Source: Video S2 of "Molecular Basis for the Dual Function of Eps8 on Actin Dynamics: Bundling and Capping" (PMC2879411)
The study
The authors ask which parts of the actin-binding protein Eps8 act on filament ends and which on filament sides, using purified proteins, electron microscopy, mutants, cultured cells and C. elegans. One test is a cell-free assay in which beads are placed in a mix of purified proteins.

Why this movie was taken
It is a reference condition in the bead assay, with gelsolin, a known capping protein (it blocks the growing ends of actin filaments), and no Eps8. Other movies leave capping protein out or use Eps8 fragments. Polystyrene beads 2 µm across, coated with N-WASP, sit between slide and coverslip in F-actin, ADF, profilin, Arp2/3 complex and gelsolin (50 nM in the figure legend). There are no cells. Single-panel phase contrast, 20× objective, no fluorescent marker. According to the methods, recording began after at least 30 min of incubation, one image every 30 s for 20 min. No clock or scale bar is visible in the frames seen.

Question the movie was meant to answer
With gelsolin as the capping protein, what do the beads do over time, and does anything visible form or change around them?

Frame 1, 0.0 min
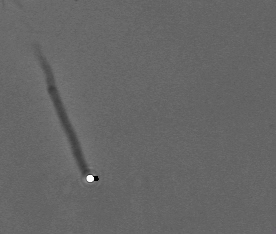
N-WASP on the bead recruits and activates Arp2/3 complex, which branches new filaments from existing ones at the surface. Their barbed ends elongate with profilin-actin, while ADF speeds disassembly of older filaments and so resupplies monomer. Gelsolin matters because it caps barbed ends: in reconstituted motility generally, capping keeps filaments short, confines growth to the bead and saves monomer for it, so that the network, once its symmetry breaks, can push the bead. The movie asks whether gelsolin supports this without Eps8, setting the reference for the Eps8 fragments.

The system has already broken symmetry during the incubation. The bead carries a single actin tail on one side, more than ten bead diameters long and about as wide as the bead, dense enough to show dark in phase contrast without any label. The surrounding solution shows no visible bundles or network, consistent with assembly being restricted to the N-WASP surface. The tail is a record of past growth, oldest at its far end. Its fading there probably reflects ADF-driven disassembly, though it could also be leaving the focal plane. The kink partway along suggests a past change in the bead's heading or a bend in the tail. Whether the bead is still being propelled cannot be judged from one frame.

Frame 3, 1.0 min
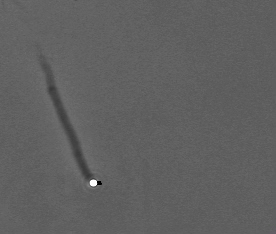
The actin network is still propelling the bead. It advanced by somewhat less than its own diameter, roughly 1.5 µm if its bright disc approximates 2 µm, and the tail remained continuous with its rear. The recording repeats its first image, so this is a single half-minute step, at about 3 µm/min. The kink stayed where it was, so the older network is not sliding backward. The added length lies between kink and bead, as expected if N-WASP and Arp2/3 complex keep creating branches at the surface and their barbed ends elongate there before gelsolin caps them.

The opposite end of the tail has thinned and drawn back by a little under a bead diameter, while the kink remains sharp. This supports ADF-driven disassembly over a general loss of focus, though a tilt of the far tip is still possible. With growth at the bead and loss at the old end, the whole tail behaves as a treadmilling array, probably recycling subunits through profilin-actin. The step veers slightly from the tail's long axis, so the push is probably a little off-centre.

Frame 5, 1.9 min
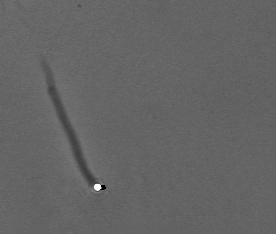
The actin network has nearly stopped driving the bead. In the first half of this interval the bead advanced about 1.1 µm, a little less than in the step before, but in the second half only about 0.4 µm, roughly a quarter of its earlier rate. Filaments still tethered to N-WASP may be resisting the push, though a brief drop in elongation or an obstacle would look the same. The kink stayed put, so insertion of new actin at the bead surface still accounts for the advance.

The youngest stretch of tail now curves behind the bead, following the off-axis heading it took earlier. This strengthens the idea of an off-centre push: growth is probably unevenly distributed around the rear of the bead, and the network preserves the turn as a bend.

At the old end, the faint tip retreated by more than a bead diameter, so loss outpaced growth and the visible tail shortened slightly. The segment beyond the kink also paled, suggesting that ADF removes actin throughout the aged network, not only from its tip. Disassembly therefore continues while propulsion falters.

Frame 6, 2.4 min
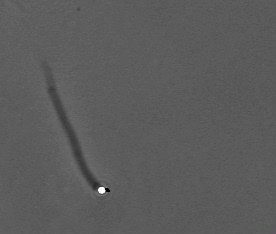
The actin network has resumed full propulsion: the bead advanced about 1.3 µm in this half minute, over three times the previous step and nearly the rate seen at the start. The near-stall therefore lasted about one step, with no regular rhythm so far. One possible cause is that filaments still tethered to N-WASP resisted the push until enough of them detached or were capped by gelsolin.

The kink again held its place while dense new network filled in behind the bead, where it had almost stopped. The older tail thus still serves as a stationary base, and assembly probably continued while the bead was held. The heading swung further the same way, deepening the bend in the youngest stretch. A turn that persists over several steps favours a lasting asymmetry in filament growth or attachment over random jitter.

The oldest, faint end receded by somewhat less than a bead diameter, roughly matching the gain at the bead. Assembly and probable ADF-driven loss therefore nearly balanced in visible tail length.

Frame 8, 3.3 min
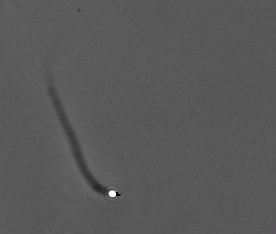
The actin network has settled back to its pace from before the near-stall: the bead covered about 2.9 µm, in two similar half-minute steps. With the preceding step also close to that pace, the slowing looks like a brief interruption of otherwise steady propulsion. The bead's turn continues the same way.

The dense patch first seen against the bead stayed in place as the bead moved on, leaving paler, slightly narrower network between them. Actin was therefore probably packed more tightly while the bead was held, then spread over more length as it sped up, perhaps after filaments tethered to N-WASP let go. Phase halo from the bead may exaggerate the paleness.

The faint segment beyond the kink has nearly vanished, while the kink persists as a fairly sharp edge. Visible loss, about one and a half bead diameters, again roughly matches growth, so probable ADF-driven turnover kept up with the faster bead.

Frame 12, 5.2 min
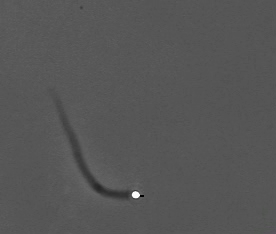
The actin network is in steady propulsion: the bead covered nearly 6 µm in four almost equal half-minute steps, about 3 µm/min. Recovery from the near-stall was therefore lasting. Branching, elongation and gelsolin capping probably keep roughly constant proportions at the bead surface.

The turn ended early in this interval and the bead then ran almost straight, so the push has probably become more even across its rear. The older bend stays in place behind it, with the dense patch still embedded there. Network that looked pale and narrow beside the bead at 3.3 min is now darker and full width, so much of that contrast was phase halo, although the new tail remains slightly paler than the patch.

The faint remnant beyond the kink disappeared, then the kink itself faded where it stood as the adjoining segment thinned and paled. This gradual fading fits ADF-driven loss throughout the aged network.

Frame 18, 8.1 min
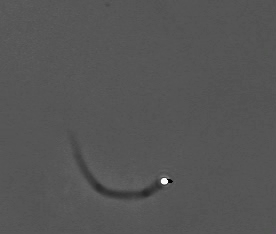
The actin network is still driving the bead, but with a brief stall-like slowing. Of about 8 µm covered, one half-minute step ending at 6.2 min was only about 0.9 µm, against 1.3–1.5 µm in the others. The steady regime I described at 5.2 min therefore has interruptions.

A new dense patch of network marks the spot the bead occupied at the end of that short step, and it stayed there as the bead left. This is the second pairing of slowing with dense actin, which strengthens the idea that assembly continues while the bead is held back, perhaps by filaments still tethered to N-WASP. The bead then swung in the same sense as its earlier turn before running straight again, so uneven tether release could have shifted the push. The sharp bend might itself add some apparent density.

The old end receded by about 11 µm, exceeding growth, so the visible tail shortened slightly. The first patch outlasts that loss in place, now closer to the disassembling end.

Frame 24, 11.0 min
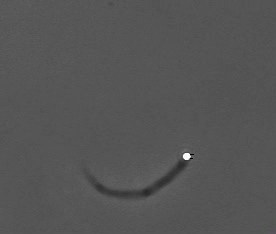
The actin network has returned to steady propulsion: the bead covered about 8 µm in six half-minute steps of roughly 1.3–1.5 µm, with no repeat of the stall. The shortest step, ending at 10.0 min, was only about 15% below the usual pace, yet slightly denser network now lies where the bead was then, just behind it. The rest of the new tail is full width and fairly even, with no patch comparable to the two earlier ones. A small slowing with a small gain in density, after larger slowings with denser patches, supports the link between speed and packing, though not yet its cause. The path bends the same way late in the interval, so a bias in the push probably persists.

The sharp bend and its patch stayed in place as the bead left, so the tail still supports the push without sliding back. At the old end, the visible tip receded about 10 µm, again slightly outpacing growth, and the actin beyond the first patch thinned. What remains there was laid down before that patch, so it is over eight minutes old. The patch itself remains distinct, probably because its denser actin takes longer for ADF-driven turnover to erase.

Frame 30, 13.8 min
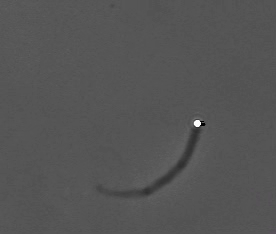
The actin network keeps propelling the bead steadily at about 3 µm/min: it covered roughly 8.5 µm in six similar half-minute steps. The heading swung further the same way, quickly at first and then gently, so a bias in the push persists.

The denser spot left at the slightly short step ending at 10.0 min now stands out at a fixed bend in the tail. That step also began a turn, so mild slowing and crowding of actin on the inner side of the curve could both contribute to the extra density.

Tip retreat, about 6 µm, slowed on reaching the first patch, and growth lengthened the visible tail by about 3 µm. By 12.9 min the tip had passed the place where the bead stood at 0.0 min, so all the starting actin has been replaced by network built during the recording. The first patch, nearly twelve minutes old, is now the faint terminal remnant, while the network between it and the sharp bend has paled and narrowed. Probable ADF-driven loss therefore continues along the aged tail, with denser actin surviving longer.

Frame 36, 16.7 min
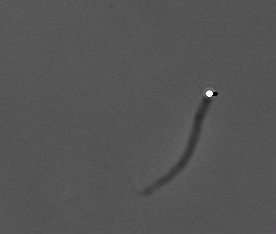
The actin network keeps propelling the bead at nearly the same pace, about 8.4 µm in six half-minute steps. The bias in the push reversed abruptly: in the step ending at 14.8 min the bead swung some 15–20° against its earlier turn, then drifted slowly back in the earlier sense. The asymmetry at its surface was therefore long-lived but not fixed, perhaps because tethering or branching briefly redistributed around the rear.

A slightly darker spot marks this new bend and stayed there as the bead left. The two steps around the swing were about 10% short, so mild slowing again accompanied denser network, and turning alone need not explain it.

The old end retreated about 12 µm, outpacing growth. The first patch disappeared, and the actin between it and the sharp bend faded along its length, leaving the paling second patch as the terminal remnant. That patch is about ten and a half minutes old, near the first patch's age when it became the remnant. Visible tail length therefore probably reflects growth rate multiplied by a fairly stable, likely ADF-limited, network lifetime.

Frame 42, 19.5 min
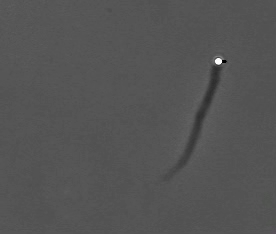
The actin network keeps propelling the bead at about 3 µm/min, covering roughly 8.5 µm in six nearly equal half-minute steps. The heading continued in its earlier turning sense until about 18.6 min, then swung back by some 15° over the last steps. The bias in the push is therefore now shifting within minutes rather than holding one direction. The darker spot at the last bend stayed fixed as new tail formed ahead of it.

At the old end, the second patch initially held the tip in place while the network beside it paled. The patch then vanished between 18.1 and 18.6 min, at about twelve minutes old, and the tip jumped back about 4 µm. Denser actin thus delays, but does not prevent, probable ADF-driven loss. Net retreat was about 7 µm, so the visible tail lengthened slightly.

The terminal actin is now about eleven and a half minutes old, which supports a fairly stable network lifetime. With gelsolin as capper and no Eps8, this bead sustained propulsion with turnover to the end; gelsolin's necessity needs the uncapped comparison.

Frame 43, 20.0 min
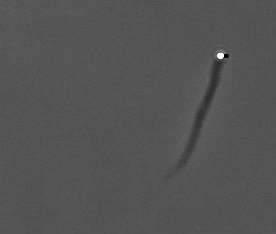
The actin network is still driving the bead at its sustained pace, with an advance of about 1.5 µm in this last half minute. The bead again moved slightly to one side of the tail's axis, keeping the direction it had taken by 19.5 min. The push therefore probably remains shifted, although a single small step is weak evidence. The fixed bend stayed in place, so the existing tail still supports the push without sliding back.

The old tip thinned, paled and receded by about 1 µm, roughly matching growth. The young tail kept its width, so this loss at the old end is probably disassembly rather than a change of focus.

The whole present tail was built during the recording, and its oldest remaining actin was laid down more than eight minutes after the start. This is strong evidence of continuous assembly and probable ADF-driven turnover with gelsolin and no Eps8, with no sign of exhaustion, at least for this one bead.

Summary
N-WASP on the bead activates Arp2/3 complex, which branches filaments at the surface. Profilin-actin presumably elongates their barbed ends until gelsolin caps them, while ADF dismantles older network and resupplies monomer. Symmetry had broken before recording, so the bead already carried one long actin tail at 0.0 min. Growth at the bead pushed it at about 3 µm/min throughout, apart from a near-stall in the step ending at 1.9 min and a milder slowing ending at 6.2 min. It covered about 60 µm in total, if its bright disc approximates 2 µm. Kinks, bends and dense patches stayed in place, so the older tail served as a stationary base for the push. The bead mostly turned one way until an abrupt reversal at 14.8 min, after which its heading wavered. Aged network paled, thinned and vanished after roughly eleven to twelve and a half minutes, probably through ADF. Loss roughly matched growth, so visible tail length changed little. All the starting actin had been replaced by about 12.9 min.

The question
With gelsolin as capper, the N-WASP bead is propelled continuously by a single, dense actin tail that grows at its surface and disassembles at its old end. The movie answers this clearly for one bead. The frames at 0.0, 2.4, 8.1, 13.8 and 20.0 min show the bead advancing and the tail following its path. Fixed features at 8.1 and 13.8 min place growth at the bead. In the companion movie without capping protein (Video S1), the bead moves only about 1 µm in 20 min and sits among long, looping bundles with no comet tail. The pair supports a need for capping, though each shows a single bead. The movie does not show how symmetry broke or how typical this bead is. Gelsolin and ADF activities are inferred, not seen; because gelsolin can also sever filaments (PMC4506460), it might contribute to disassembly.

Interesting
1. The tail had a fairly stable lifetime. Two patches became the terminal remnant at about ten and a half to eleven minutes old and vanished at about twelve to twelve and a half. Visible length may therefore equal speed times ADF-limited lifetime, a relation known from Listeria tails and lamellipodial fragments (PMC6417862). The starting tail was similarly long, so the bead probably moved at about the same speed before recording. In reconstituted lamellipodium-like networks, ADF/cofilin breaks dense actin more slowly and large fragments come off (PMC6417862), which could explain why patches linger and the end then jumps back. Moderately sure; vary ADF and measure decay with labelled actin.

2. Tail density varied with speed. The densest patches mark the near-stall and the 6.2 min slowing, and weaker spots mark steps only 10–15% short. Turning was more weakly related. Tethered filaments could hold the bead while assembly continues; in other work, load slows branched networks and makes them denser (PMC9328761). The association is fairly clear for this bead, its cause uncertain; image labelled actin and Arp2/3 with faster tracking, and alter N-WASP density.

3. The turning bias lasted many minutes, then reversed within a single step and afterwards shifted every few minutes. Branching or tethering may be uneven around the bead and redistribute, although bead rotation or a surface coating defect could contribute. Persistence is clear, cause speculative; track marked beads carrying fluorescent N-WASP, and compare many beads.

